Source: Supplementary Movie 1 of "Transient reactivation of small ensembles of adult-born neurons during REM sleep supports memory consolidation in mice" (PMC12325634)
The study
The authors use calcium imaging and optogenetic silencing in freely moving, naturally sleeping mice to ask what young adult-born neurons of the hippocampal dentate gyrus do in REM sleep after contextual fear conditioning.

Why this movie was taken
It shows example recordings from the imaging experiment. About 4-week-old adult-born neurons in nestin/cfos/G6s triple-transgenic mice express the calcium sensor GCaMP6s (grey scale, brighter when calcium rises), filmed through a 1-mm implanted lens with a miniaturised head-mounted microscope. Left panel, 'post-Shock': recorded in the conditioning chamber (context A) after foot shocks. Right panel, 'REM episode #1': recorded in a later REM sleep episode in the home cage. The same neurons were tracked across sessions; red, green and blue outlines mark the same three neurons in both panels. The recording is about 30 s, played at 3x speed. No clock or scale bar is visible in the frames seen; how the images were processed for display is not stated.

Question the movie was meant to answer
Which neurons, outlined or not, show calcium signals in each of the two sessions, and when?

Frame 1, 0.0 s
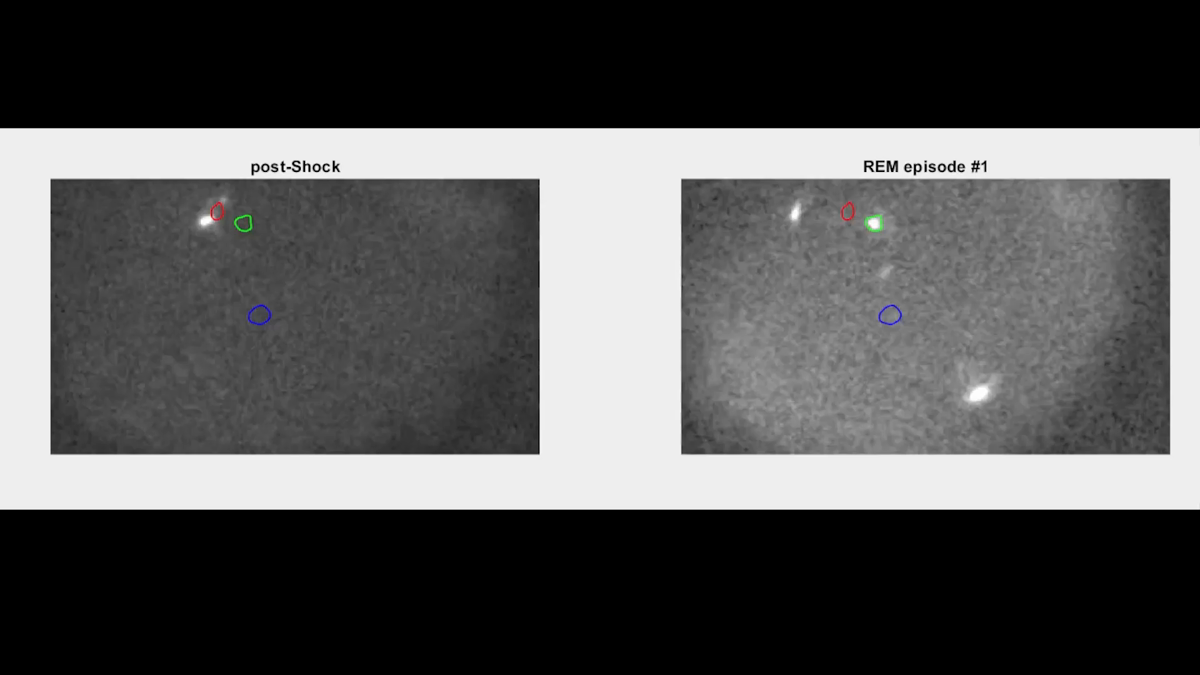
The cells here are adult-born granule neurons of the dentate gyrus, about four weeks old. From other work, cells of this age receive entorhinal input, contact CA3 through mossy fibres, and are unusually excitable and plastic [PMC4131194] because inhibition onto them is still maturing [PMC7726349], within a circuit that fires very sparsely. Spiking opens voltage-gated calcium channels and GCaMP6s brightens as calcium binds. The sensor decays slowly, so a bright soma reports recent firing, probably bursts, rather than single spikes. The experiment asks whether neurons active after foot shock are active again in later REM sleep, when theta rhythm and high cholinergic tone are thought to support memory consolidation.

Activity is already sparse in both states. After shock, one compact source is bright against the edge of the red-outlined neuron, and a fainter, elongated one lies on the opposite side of the same outline, perhaps a second cell or a process. The signal drops steeply inside the outline between them, so both probably belong to neighbours. The green- and blue-outlined neurons are silent. In REM, the green-outlined neuron has high calcium, as do two unoutlined cells, one on the red-outlined neuron's side of the group and one far from the outlined cells, while a fainter source lies between the green- and blue-outlined neurons. The red- and blue-outlined neurons are quiet. The brighter REM background may be display scaling, so absolute levels cannot be compared between sessions.

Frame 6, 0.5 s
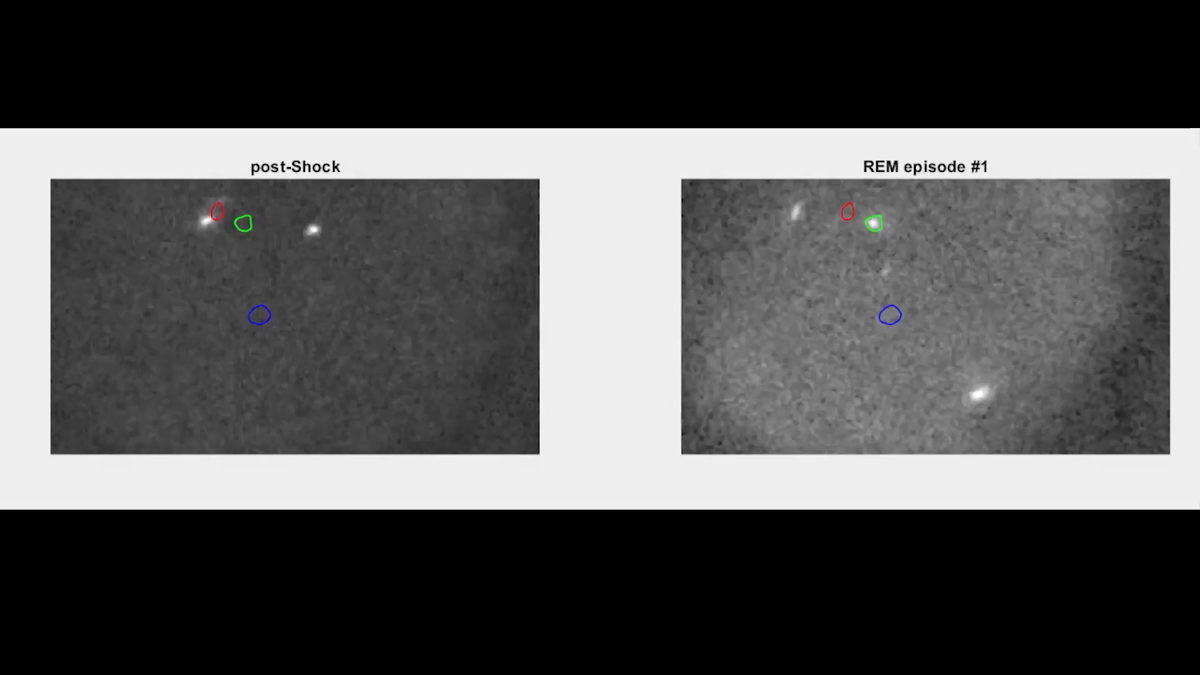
After shock, another adult-born neuron starts firing: an unoutlined cell on the far side of the green-outlined neuron from the red one. It rises from background to a weak, fairly steady signal, then brightens sharply by the end of the interval. This two-step rise probably reflects a few spikes followed by a stronger burst, as entorhinal drive overcomes inhibition, though the calcium signal cannot give spike counts. The source beside the red-outlined neuron dims only slightly, and the green- and blue-outlined neurons stay silent, so the cells are recruited one at a time, not as a synchronous group.

In REM, no new cell switches on. The two unoutlined cells and the faint source between the green and blue outlines fade, and the green-outlined neuron dims more modestly. This fits calcium being cleared and slowly released by GCaMP6s after firing that began before the clip. The red- and blue-outlined neurons remain quiet, and no signal appears at the position of the newly active post-shock cell.

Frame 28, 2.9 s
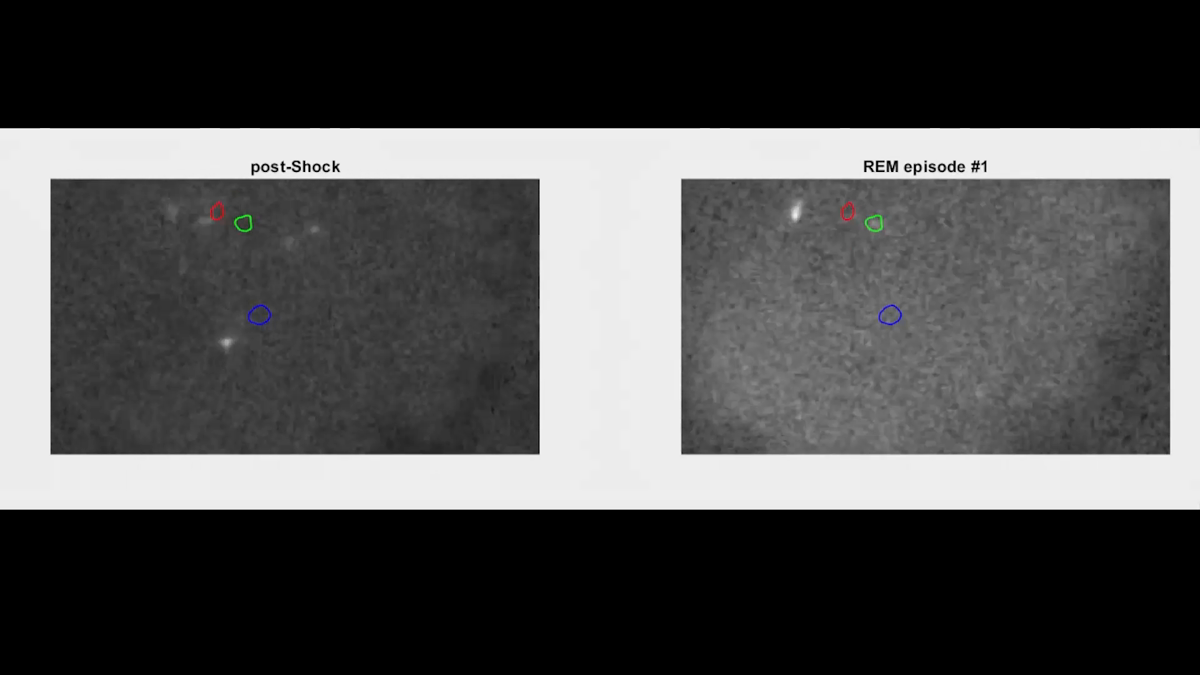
Under both conditions, the adult-born neurons fire in brief, separate episodes, with earlier calcium transients decaying as different cells take over. After shock, the source beside the red outline declines throughout. The cell beyond the green-outlined neuron declines, then brightens again abruptly mid-interval before fading, so it has fired a further time. Two unoutlined cells on the far side of the red outline become weakly active almost together, one close to the outline and brief, the other farther away and slower to fade. Later, a cell next to the blue-outlined neuron brightens abruptly and is already dimmer by the end, suggesting a short burst. The three outlined neurons show no clear signal.

In REM, the green-outlined neuron and the distant cell decay nearly to background without firing visibly again. If the labels give playback time, this takes several real seconds, plausible for GCaMP6s after a strong burst. The unoutlined cell on the red side also fades, then sharply re-brightens, so it has fired anew. Its centre lies about half a soma width from that of the weak, slower post-shock cell, so it is more likely a neighbour than the same neuron active in both states, though slight overlap of the images leaves this open.

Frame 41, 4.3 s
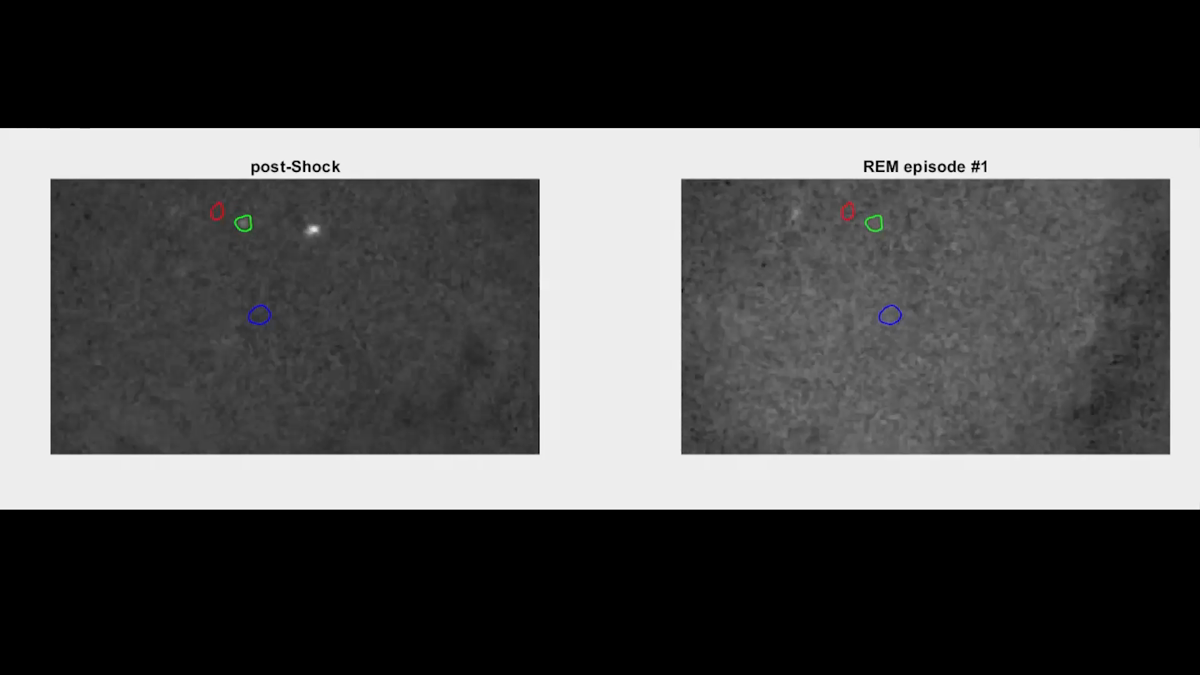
After shock, the green-outlined neuron becomes active for the first time in this clip: a weak signal appears inside its outline late in the interval and persists to the end, fitting a few spikes more than a strong burst. Because this tracked cell also had high calcium early in the REM clip, it is the first outlined neuron seen active in both states. That fits reactivation of an experience-active cell, but one overlap could also reflect a generally excitable neuron.

Before this, the unoutlined cell beyond the green-outlined neuron fires strongly, jumping from near background to the brightest signal, then dimming slowly. It appears to be the cell that fired earlier after shock, so individual neurons can burst repeatedly. The cell beside the blue outline decays to background.

In REM, the cell that re-fired near the red outline fades steadily, consistent with calcium clearance, and no new cell clearly replaces it. The red- and blue-outlined neurons remain silent in both sessions.

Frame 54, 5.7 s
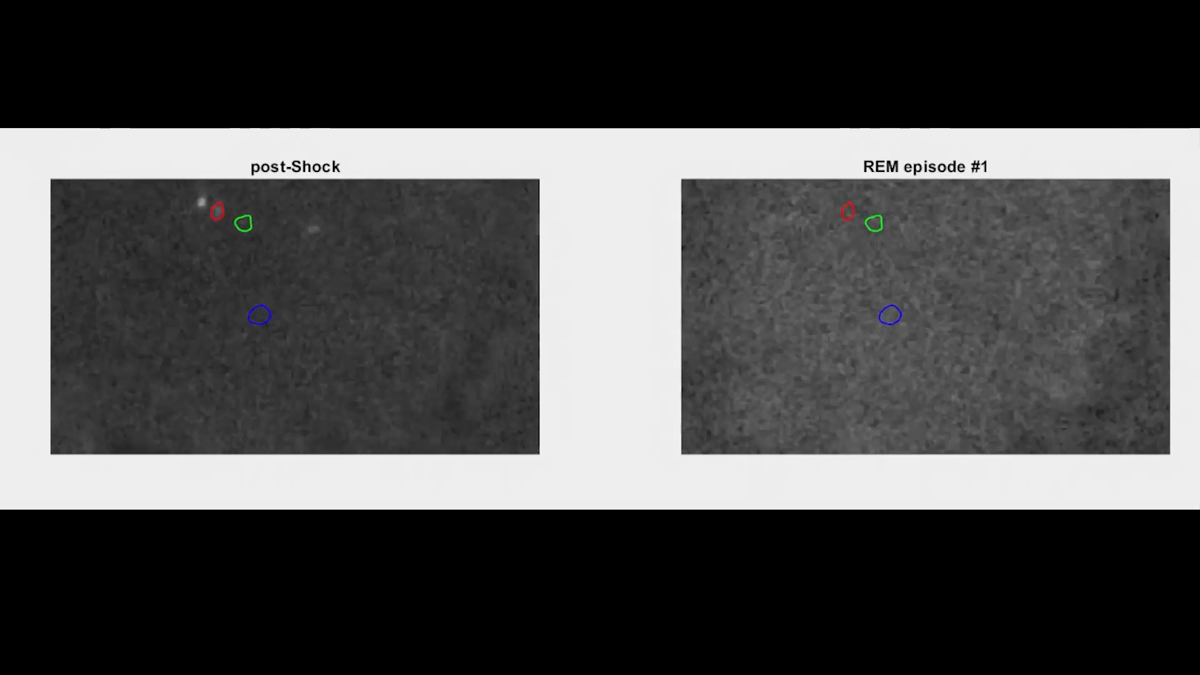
After shock, two neighbouring adult-born neurons become active almost together, a closer coincidence than most of the one-at-a-time recruitment seen before. An unoutlined cell just beyond the red-outlined neuron rises in two quick steps to a bright peak and then dims. It sits about one soma length from the source that was bright beside the red outline at the start, so it is a different neuron, probably the one that was weakly active there afterwards. As it peaks, a weaker signal appears inside the red outline, so this tracked neuron is probably firing for the first time in the clip. The signal forms its own peak, separated from the brighter neighbour by a gap at background level, which argues against scattered light. The two may share an entorhinal input, but one coincidence does not show coupling. The green-outlined neuron's weak transient decays to near background, and the strongly active cell beyond it also fades, with no sign of renewed firing.

In REM, the last clear transient, in the unoutlined cell on the red side, disappears, and no outlined neuron shows a convincing new signal. That REM cell sits farther from the red outline than the cell now firing after shock, so they are probably different neurons.

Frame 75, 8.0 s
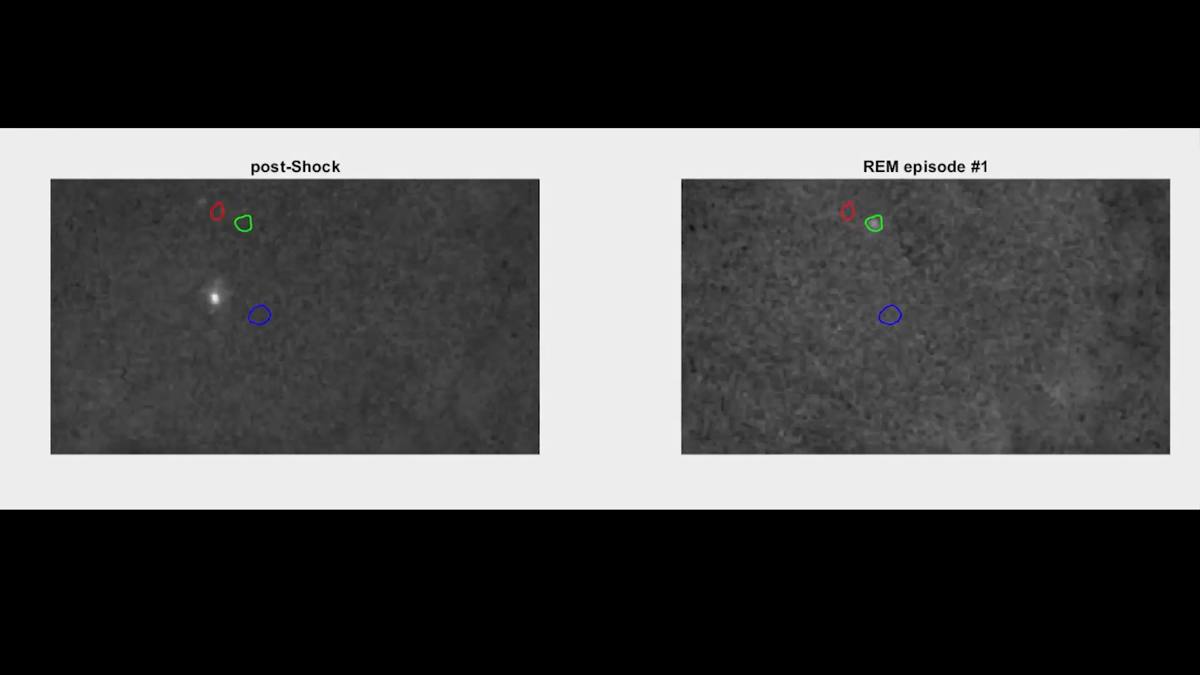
In REM, the green-outlined neuron fires again: its soma goes from background to a clear peak between neighbouring frames before the middle of the interval, then fades steadily to a weak signal. This second transient shows that its high calcium at the start of the REM clip was not an isolated event. With its weak post-shock signal, it strengthens the case that this neuron is active in both states, though it may simply be an excitable cell. The red- and blue-outlined neurons show no clear REM signal.

After shock, an unoutlined neuron beside the blue-outlined one produces one of the strongest signals so far, climbing in two steps to a peak before dimming slightly, as expected from a burst followed by slow GCaMP6s decay. It is about two cell widths from the cell that burst next to the blue outline earlier, so another neuron has been recruited. A weaker spot about one cell away lights up just before it and is already fading as the main soma climbs to its peak, so it is probably a separate neuron rather than that cell's dendrite. The cells near the red and green outlines return almost to baseline, so firing again passes to different cells. The near-simultaneous onsets in the two panels mean nothing, because the sessions were recorded separately.

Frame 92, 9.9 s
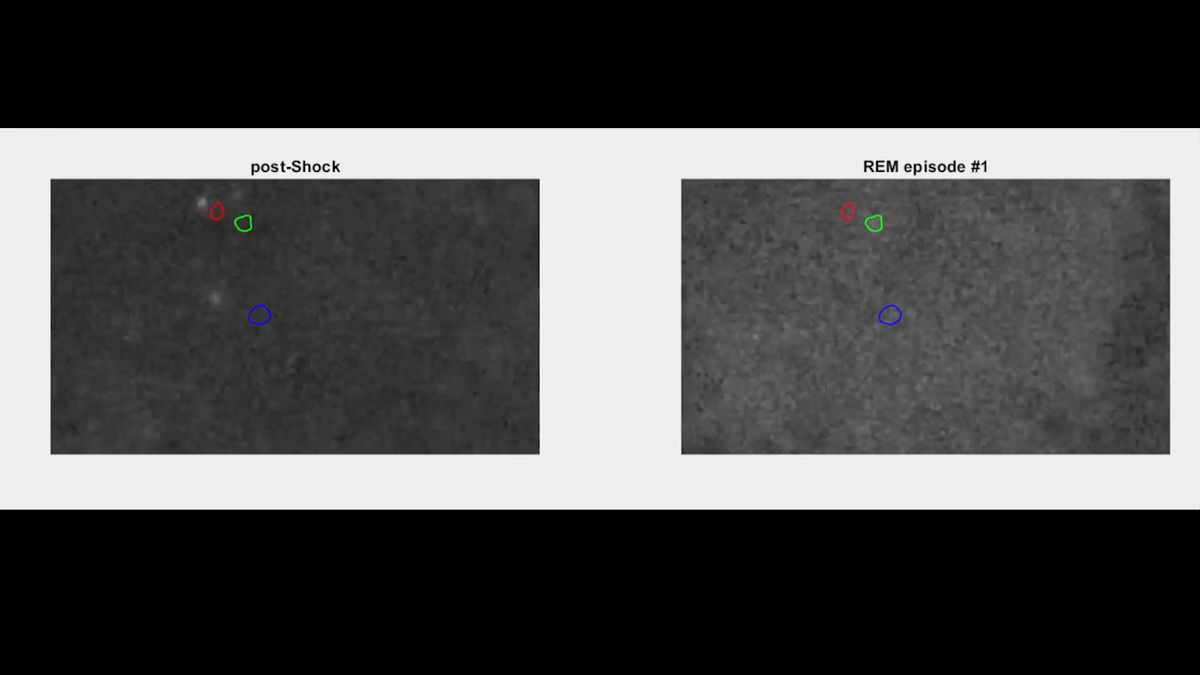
After shock, the unoutlined neuron just beyond the red-outlined one fires again, probably in a strong burst: it jumps from a faint trace to a bright peak between neighbouring frames, then dims through the rest of the interval. A second, weaker source lights up a moment before it, on the other side of the red outline and toward the green one but inside neither, and fades over a similar time. The pair could be two granule neurons sharing an entorhinal input; they lie about two cell widths apart and the weaker one leads slightly, so they are less likely to be a soma and process of one cell. The red-outlined neuron lies beside both and shows no signal of its own, although its neighbour is about as bright as it was when the red outline last filled. Spill-over from that neighbour therefore does not reach the red outline, which supports the earlier weak signal there as genuine firing.

The cell beside the blue outline decays steadily without re-firing, as expected when calcium clears after a burst. In REM, the green-outlined neuron's second transient fades almost to background, and no other cell convincingly replaces it.

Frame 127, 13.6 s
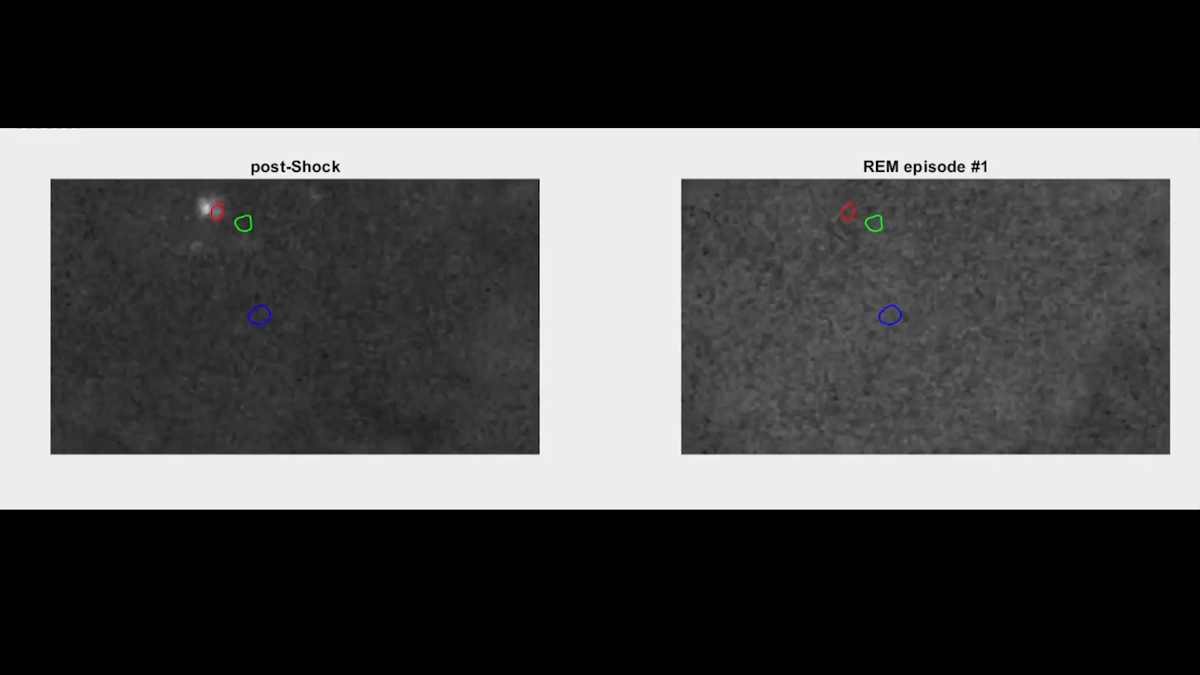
After shock, the red-outlined neuron fires more strongly than before. Its outline fills with a clear signal while the neighbour just beyond it is still dim, so spill-over cannot explain it. The cell near the blue outline brightens again in the same step, and an unoutlined cell beside the green-outlined neuron switches on a moment later. This near-coincident activity in three separated somata suggests shared entorhinal drive or a brief drop in inhibition, although a single event does not establish an ensemble.

The neighbour beyond the red outline then bursts just afterwards, while the other three decay. Late in the interval the red-outlined neuron jumps up again from near baseline, as its neighbour continues to dim, so it has fired once more. By the end, a broader bright source sits against the red outline, closer than that neighbour, so it is probably another cell or overlapping somata; a weaker source appears nearby.

In REM, no neuron shows a convincing transient, and the red- and blue-outlined cells still have no clear REM activity. The red-outlined neuron's overlap between states therefore remains unseen so far.

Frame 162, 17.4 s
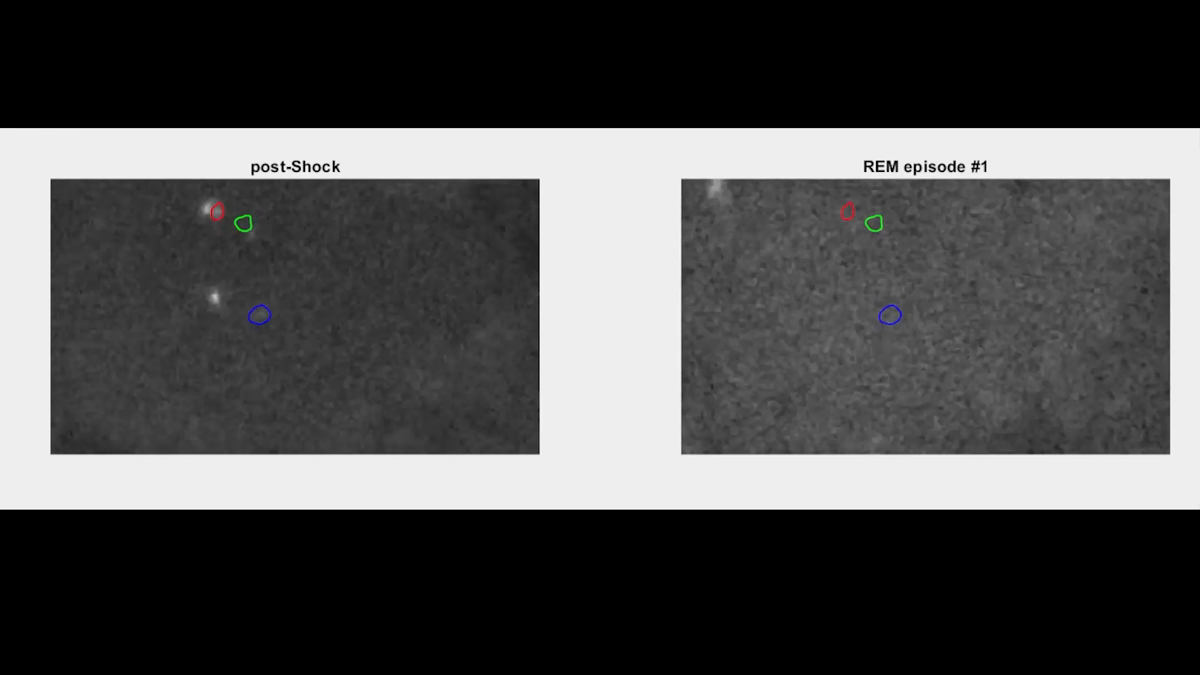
After shock, the blue-outlined neuron fires for the first time in the clip, and it does so twice. Its soma goes from background to a bright peak that fills the outline within a few frames, dims, then jumps back almost to its first peak a little over one second later by the labels before fading almost to baseline as calcium is cleared. All three tracked neurons have now shown post-shock activity, but so far only the green-outlined one has also been active in REM.

The blue-outlined neuron's second rise coincides with two others: the source against the red outline brightens again, and an unoutlined cell touching the green outline bursts from background, a different position from the cell that fired beside it before. Nearly simultaneous onsets in three well-separated somata suggest shared entorhinal drive or brief disinhibition, although neither is measured. The source against the red outline rises once more soon after, so repeated firing is what keeps it bright. Late on, the cell beside the blue outline that fired earlier brightens again, and at the very end the red-outlined neuron brightens weakly inside its outline.

In REM, an unoutlined source at the field edge, far from the outlined group, abruptly lights up and soon dims. Its elongated shape may be a soma with a proximal dendrite, or overlapping cells. No post-shock signal appears there in this interval, and the outlined neurons stay quiet in REM.

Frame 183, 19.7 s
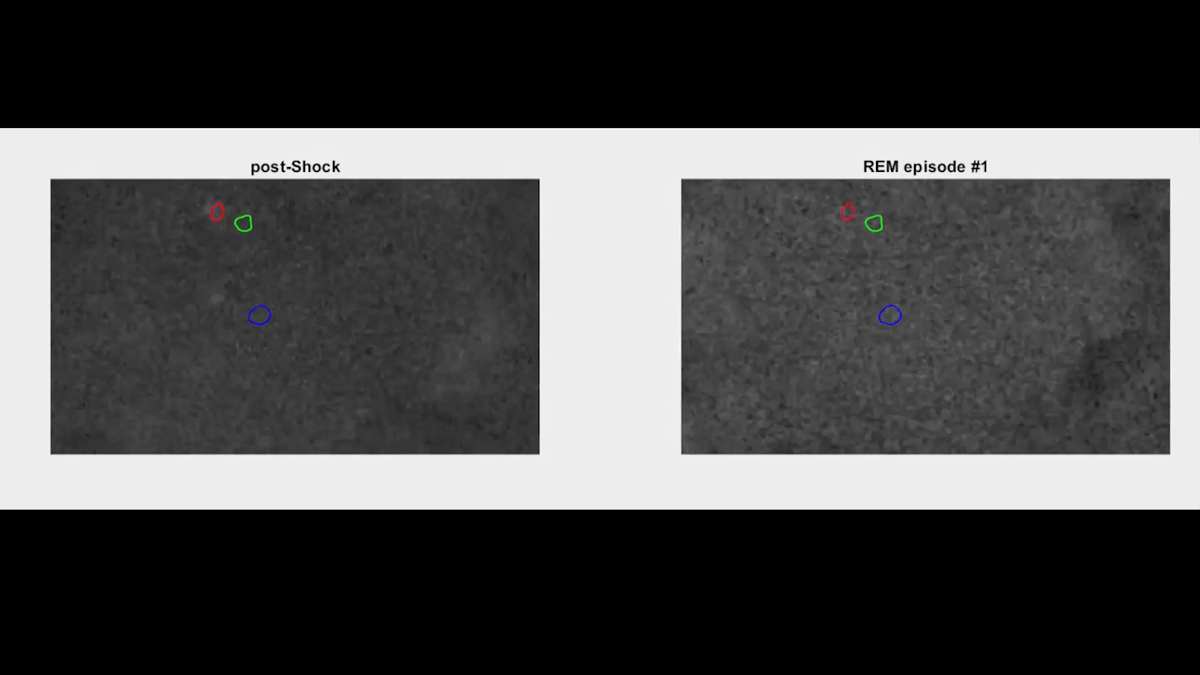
Adult-born neurons in both states fall quiet together, with calcium clearing and no cell visibly starting a new transient. After shock, the weak signal that has just appeared inside the red outline fades within the first half of the interval, fitting a few spikes in that tracked neuron. The source against the red outline and the cell near the blue outline dim in parallel, reaching near background by the end, so their firing has probably stopped or become too sparse to detect. Calcium pumps and exchangers would be restoring resting levels while GCaMP6s slowly releases its calcium. If the labels give playback time, this decay takes about seven real seconds, plausible after a strong burst. The smooth fade also fits the earlier reading that renewed firing had kept the source by the red outline bright.

In REM, the source at the field edge is gone by mid-interval. The broad, shifting dark patches on the opposite side lack soma shape and are probably background fluctuation rather than neurons being silenced. All three outlined neurons stay quiet in REM, so only the green-outlined one has shown activity in both states.

